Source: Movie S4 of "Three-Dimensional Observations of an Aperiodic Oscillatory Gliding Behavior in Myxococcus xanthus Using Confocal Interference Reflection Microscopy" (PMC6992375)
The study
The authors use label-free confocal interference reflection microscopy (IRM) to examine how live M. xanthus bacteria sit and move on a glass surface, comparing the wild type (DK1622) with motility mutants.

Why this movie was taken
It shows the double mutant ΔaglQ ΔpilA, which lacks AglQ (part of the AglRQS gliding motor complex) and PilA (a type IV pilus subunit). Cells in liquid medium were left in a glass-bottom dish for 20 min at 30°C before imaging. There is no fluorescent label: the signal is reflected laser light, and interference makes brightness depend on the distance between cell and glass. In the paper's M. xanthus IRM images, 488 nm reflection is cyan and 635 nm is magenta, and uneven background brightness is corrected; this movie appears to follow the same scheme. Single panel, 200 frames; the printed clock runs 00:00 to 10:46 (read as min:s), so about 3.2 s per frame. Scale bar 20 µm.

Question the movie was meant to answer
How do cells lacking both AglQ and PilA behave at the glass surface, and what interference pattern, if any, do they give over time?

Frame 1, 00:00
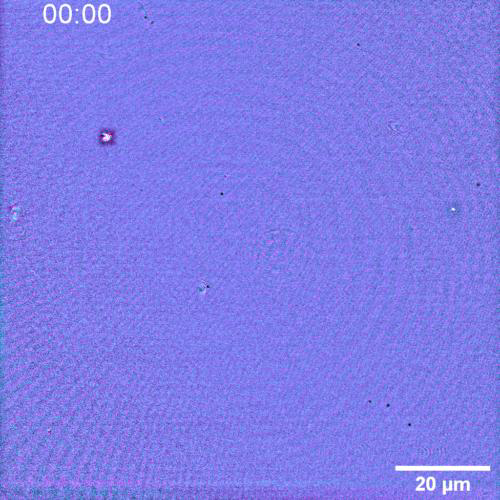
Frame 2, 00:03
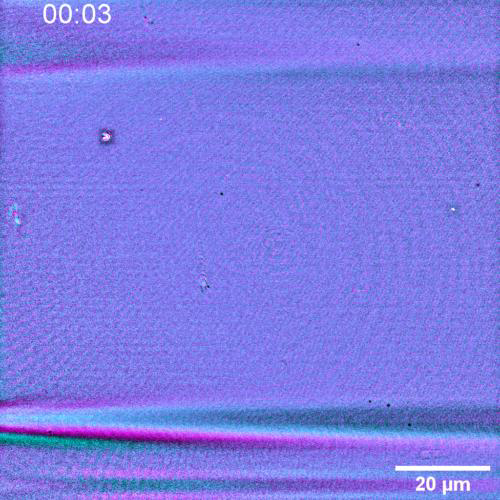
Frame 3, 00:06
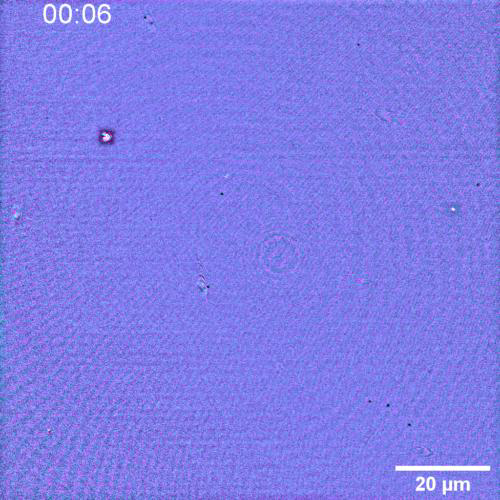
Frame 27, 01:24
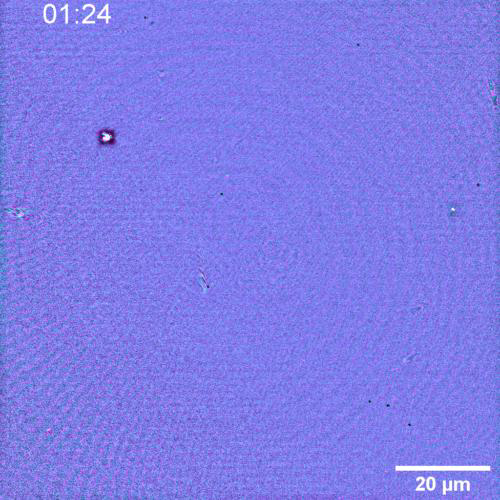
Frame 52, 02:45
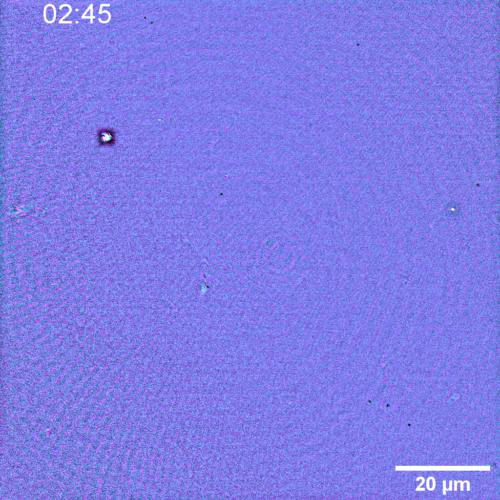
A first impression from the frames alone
A one-ended tether that holds for over ten minutes but lets the cell point only into a limited sector. Seen: in the sampled frames the trail always leaves the foothold toward the same side of the field, swinging between slightly one way and roughly 35-40 degrees the other. It never points the opposite way, even though tilt changes within seconds. Known: a micrometre-scale rod on a freely swivelling point tether explores heading by rotational diffusion. Inference: over ten minutes a free swivel should wander much further than this, so the hold may resist turning (a patch, two points, or a stiff subpolar attachment), or weak flow may bias the heading. The notes call the motion thermal on a compliant tether and do not explain why tilt is free while heading is confined.

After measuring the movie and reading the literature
Glass-held bacterium turns slowly, staying in one sector
One bacterium lacking pili and part of its gliding motor stayed held to glass near one end for almost eleven minutes; its free end bobbed within seconds, but in the frames where its direction could be read it stayed in a sector of about 80 degrees, probably because the hold slows turning.

The tests that would settle the cause (killed cells, tracer beads, faster frames, many cells) cannot be run here. What follows concerns one cell in one movie.

Movie S4 asks how M. xanthus cells lacking PilA and AglQ behave at glass. The paper answers that they do not adhere and show no adherence pattern. One cell disagrees: it is held at one place for all 200 frames, with a bright near-contact foot and a fringe trail along its raised body.

The observation holds with a limit. In 161 of 161 frames with a readable axis the cell lies between -37 and +42 degrees of up. A second measure puts 142 of 156 frames within 45 degrees of up but 10 more than 90 degrees away. Four of those 10 have a readable axis near up, and none shows a multi-fringe trail pointing down; several show a faint tail below the foot and three are ambiguous. Brief reversals are therefore not excluded. Tilt-related signals fade within about three frames, while heading stays correlated over ten or more.

Body axes cross inside the foot, and the near end swings weakly the other way. This suggests a hold slightly behind the pole, although the lowest row band shows no such swing.

The interpretation splits in two. Slow turning is fairly well supported: effective D is 0.0011 rad2/s, below nearly all rod-drag estimates, and a free swivel at 0.0036 or more would rarely stay so narrow. Only 1 of 3 attached cells does this: two neighbours each swept about 103 degrees in 33-53 frames, more than the focal cell in any equal window, and at matched noise turned three to six times faster. The contrast weakens if tracking noise is only 4 degrees, and the right neighbour's early range is barely larger than the focal maximum. A true sector with elastic limits is not shown: random turning at the cell's own slow rate gives the range in 16% of runs, and a restoring-force model is no better (p=0.29).

Uniform flow is unlikely, since the neighbours' axes do not follow the focal cell, but local flow is unmeasured. The nearby speck does not explain limits on both sides.

The best account, about even odds, is a small patch or several bonds adding rotational friction. Multi-tether hold is known for cocci on glass, and upright M. xanthus is known but credited to pilus tips. What remains new is one pilus-independent, slow-turning hold. It is a modest case.

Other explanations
(1) Elastic hold with a preferred heading (first reader): fits (tau about 57 s, SD 16 deg) but not preferred, p=0.29; about 15%. (2) Free point swivel with strong wall drag: allowed if D is about 0.001-0.002, or if noise is only 4 deg; about 18%. (3) Flow alignment: untested with tracers. Against it, the left cell's axis averages -60 deg with r=0.00 to the focal heading, and the right cell's r is -0.38; about 9%. Both use axes mod 180 and the left cell's free end is ambiguous. (4) Obstruction by the dark speck: specks occur across fields; this one lies about 5 px right of the pivot and cannot explain the left limit; about 5%. (5) Raster distortion or drift: affects shape within a frame, not heading correlated over tens of frames; fixed specks stay put; about 3%. (6) Residual cell activity: no killed-cell control, not testable.

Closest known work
Nearest: PMC4731782 (opened): M. xanthus cells tethered upright on polystyrene in methylcellulose, attributed to pilus tips, more frequent without EPS. Same: one-end hold, body raised. Different and left as new: no PilA, glass and growth medium, one cell's heading and pivot measured. PMC5491521 (opened): eight coccal strains held on glass by multiple reversible tethers with confined Brownian motion; same physical idea, but nanometre translation of cocci, no rod heading. PMC3016331 (opened): defines tethered M. xanthus and links tethering to pilin-surface binding; DK10410 ΔpilA and ΔaglZ ΔpilA lacked the rapid pilus motility; no heading data. PMC6992375 (opened): source movie; mutants said not to attach. Search was limited to open PMC titles and abstracts.

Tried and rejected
Ray-energy heading alone: 10 of 156 frames call backward, kept as counter-evidence and inspected. Dark-arc direction: 32 of 188 beyond 90 deg, unreliable. MSD plateau as proof of confinement: single realisation, p=0.29. Neighbour comparison with free noise per cell: left CI overlaps; redone with matched noise. Speck as common optical spot: not at the same pixel in other movies. Second held cell in the ΔpilA movie: none seen. Killed cells, tracer beads and faster frames: cannot be run from these files.

